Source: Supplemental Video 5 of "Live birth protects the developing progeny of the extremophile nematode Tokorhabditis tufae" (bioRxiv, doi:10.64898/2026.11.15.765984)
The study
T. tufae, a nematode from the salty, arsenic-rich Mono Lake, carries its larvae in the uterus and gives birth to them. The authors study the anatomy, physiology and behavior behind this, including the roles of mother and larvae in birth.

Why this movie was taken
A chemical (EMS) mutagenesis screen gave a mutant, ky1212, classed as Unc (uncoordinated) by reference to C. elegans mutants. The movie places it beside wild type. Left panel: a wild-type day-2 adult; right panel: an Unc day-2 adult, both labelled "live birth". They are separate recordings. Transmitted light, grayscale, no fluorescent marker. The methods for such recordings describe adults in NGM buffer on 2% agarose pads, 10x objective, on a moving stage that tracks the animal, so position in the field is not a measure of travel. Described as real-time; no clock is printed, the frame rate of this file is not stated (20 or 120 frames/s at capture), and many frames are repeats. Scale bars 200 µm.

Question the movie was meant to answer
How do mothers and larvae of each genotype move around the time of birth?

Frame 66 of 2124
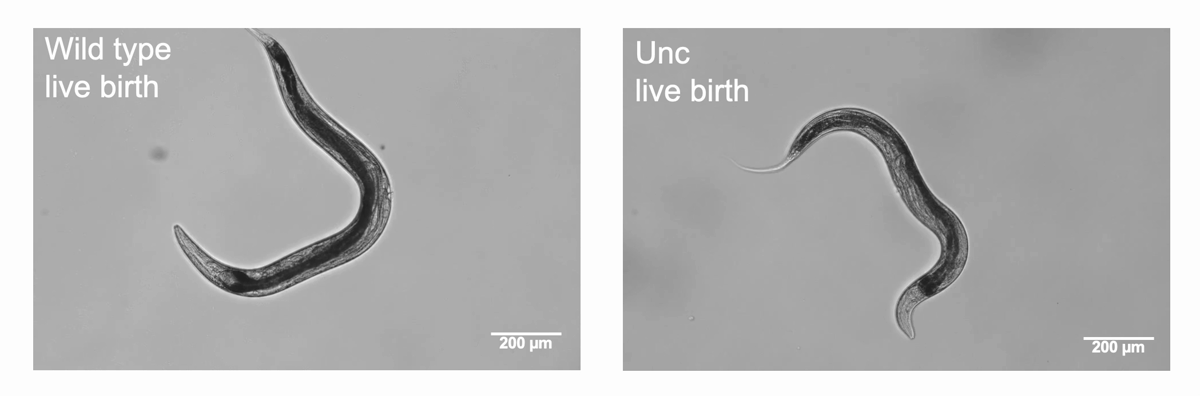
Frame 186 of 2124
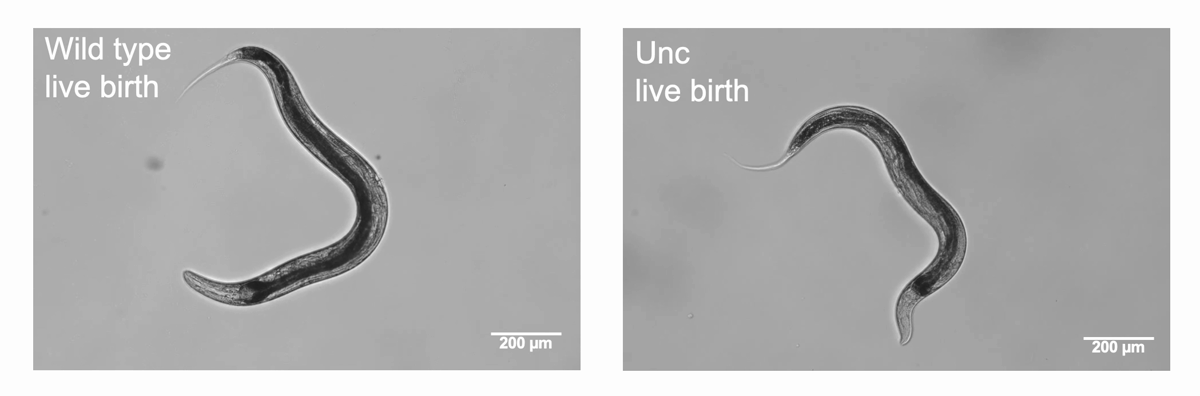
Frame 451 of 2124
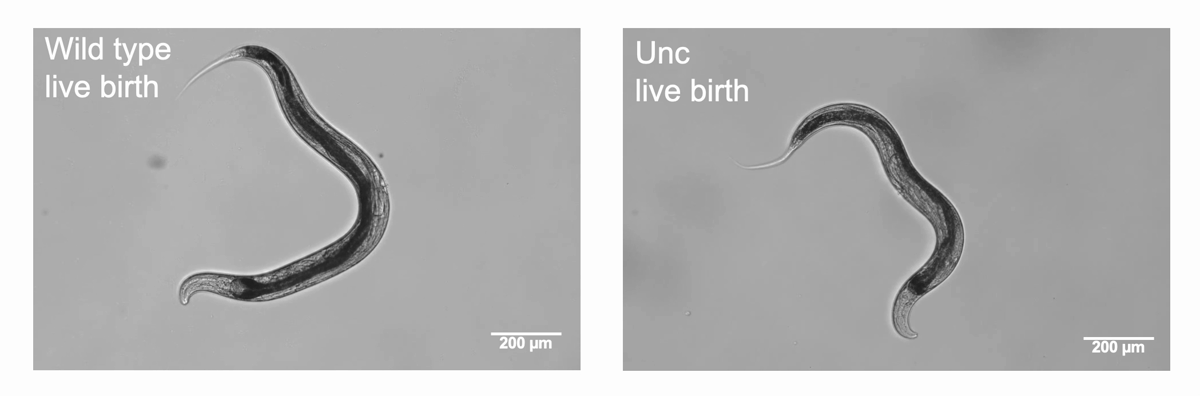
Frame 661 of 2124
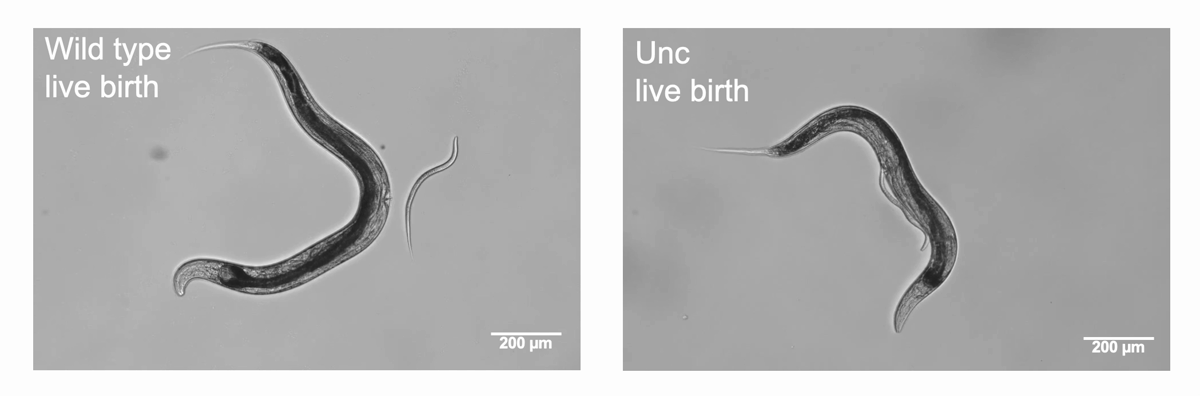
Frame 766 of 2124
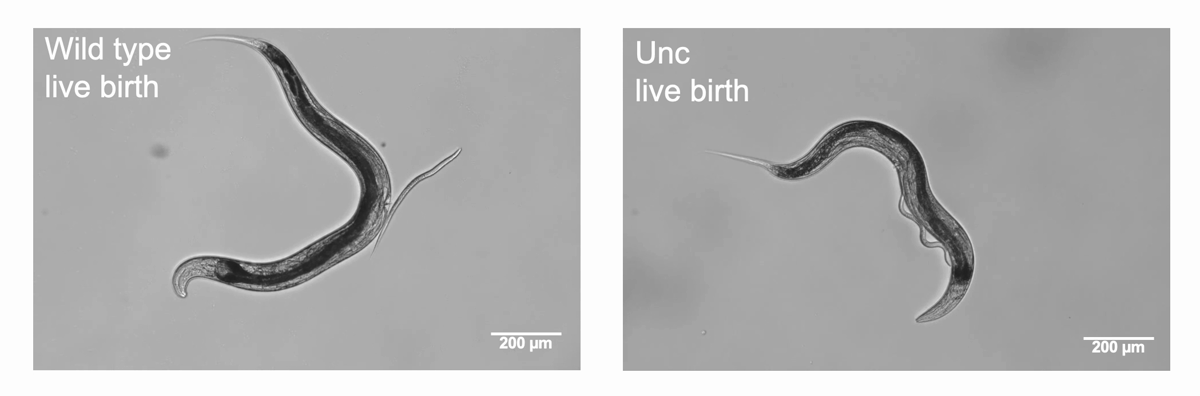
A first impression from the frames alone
A hairpin fold backs away from the vulva before a sudden birth. A rounded outline headward of the vulva, with narrow lines trailing back to it, moves from roughly 60 µm away at 364 to roughly 120 µm at 606, a slow and fairly steady retreat. The larva is out by 629 and the outline is gone by 661. The fold moves away from the exit, the opposite of what simple pushing toward it would give. A larva feeding its length past the vulva into the headward uterus while doubled over, or turning to bring its head to the opening, would produce this. A folded elastic body could also store energy that is released on opening, which would link it to the fast exit. That the outline is the larva that was born is inferred from its disappearance.

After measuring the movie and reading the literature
Unborn worm doubles back deeply before birth
In 1 of 6 filmed births, a hairpin bend inside a wild-type mother slid about 110 micrometres away from the birth opening, nearly stopped, and was lost as the larva shot out; all 6 births show a bent larva or fold near the opening, which the source paper already reports, but the other 5 do not show this steady retreat.

The main limit comes first: the steady retreat of the fold was seen in 1 of 6 births, and the tests that would explain it (a traced midline, a visible head before exit) cannot be run at this resolution.

Tokorhabditis tufae larvae are born one at a time, head first, from a uterus crowded with siblings. The first reader saw a rounded fold in the wild-type mother slide away from the vulva before a sudden birth. That observation holds. A blunt arc with trailing lines appears just headward of the vulva around frame 300 and moves toward the mother's head. With the mother straightened and each frame registered to her vulva, it lies 47 um away at frame 341, 93 um at 441, 129 um at 521 and 157 um at 601, then hardly moves until 621. The same tracker on the tailward side finds only a weak, almost static line. The larva shows a tip at 621, is half out at 625 and free at 629, and by eye the arc is lost over those frames. A contrast test of that loss did not discriminate, and a width test was confounded.

That the fold is the larva being born is inferred here but better shown elsewhere. In Video 2 a fold about 120 um out is lost as the larva emerges, its body curving from the vulva toward it. In the Unc panel the apex is drawn to the vulva during emergence. A larva about 400 um long can supply two limbs of 159 um. All 6 births show a fold or bent larva. But in Video 2 and Unc the fold is near-static before birth, and the other clips do not show a simple retreat, so it may be particular to this birth or may precede the other clips.

The likeliest account, untested, is that an active larva feeds its body past the vulva into the headward uterus while its head is at, or turning back to, the opening. Stored elastic energy as the reason for fast exit is poorly supported: Unc and SDS-mother larvae are folded too, yet leave slowly; this does not exclude it.

The paper already states that larvae take an S-shaped posture, move, and hold their heads at the vulva immediately before birth, and plots traces and tortuosity for 14 larvae. I found no plot of fold depth over time, though Fig. 4 and the supplementary figure pages were read only as legends. The species description supplies the two-armed uterus and sphincter. What remains new is one time course: the fold deepens, nearly stops, then the larva leaves.

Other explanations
1. Head-turn: the larva swims past the vulva, turns its head back, and the bend then travels headward as the rest follows. For: same kymograph; early apex starts very near the vulva. Against: nothing decisive, since the head is not seen before about 613-621. About 45%; overlaps with the best explanation (both feed body past the vulva).
2. Stored elastic energy drives the rapid exit. For: deep fold, rapid exit. Against: Unc has a fold of similar order (about 115 um) yet takes more than 60 file frames (tip at 597, tail still at the vulva at 661), and the larva in the SDS-killed mother is folded and leaves slowly. A fold is therefore not sufficient for fast exit; mutant muscle or a dead mother's vulva could differ, and the panels are separate recordings of unknown rate, so it is not excluded. About 10%.
3. Uterine or gut fold, or a larva that stays inside. For: the uterus is crowded and the contrast test of disappearance failed. Against: by eye the outline is lost with the birth, here and in Video 2, and is drawn out in Unc. About 6%.
4. Blunt head of a straight larva moving headward. Against: by eye, apex about twice a larva's width with limbs trailing back; the measured width test was inconclusive. About 4%.
5. Mother's bending, drift or tracking. Against: straightened, vulva-registered coordinates and a near-static tailward control. About 1%.

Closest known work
Nearest: the source preprint 10.64898/2026.11.15.765984 (opened). Same: bent, moving larva with head at the vulva just before birth. Differs: one posture per larva, no time course. Left as new: the fold-depth time course of one birth.
PMC8363662 (opened by keyword passages): species description; two uterine arms meeting at the vulva and a sphincter at the vaginal-uterine junction, the anatomy that would let a larva span both arms. The passages describe no larval folding before birth.
PMC10325857 (not opened; abstract opening): embryo growth and structure in T. tufae.
PMC4541324 (not opened; abstract opening): Paramecium buckles and turns in narrow channels by pushing on walls; a loose analogy.
Four searches, limited to titles and abstracts of open papers, gave no report of a lengthening hairpin inside a nematode uterus before birth.

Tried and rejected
Tailward path-finder as a null: no comparable moving band. Contrast at the last apex position as a test of disappearance: did not discriminate. Line-profile width behind the apex: confounded. Energy storage as cause of the fast exit: weakened by folded but slow Unc and SDS births. Steady retreat as a general feature: 1 of 6 births, near-static in Video 2 and Unc. Conversion to seconds: no clock, unknown repeats. Not run, no calls left: straightened tracking of the fold in Videos 1, 2, 6 and Unc; viewing Fig. 4 and the supplementary figure pages. First script ran out of memory and was rerun.

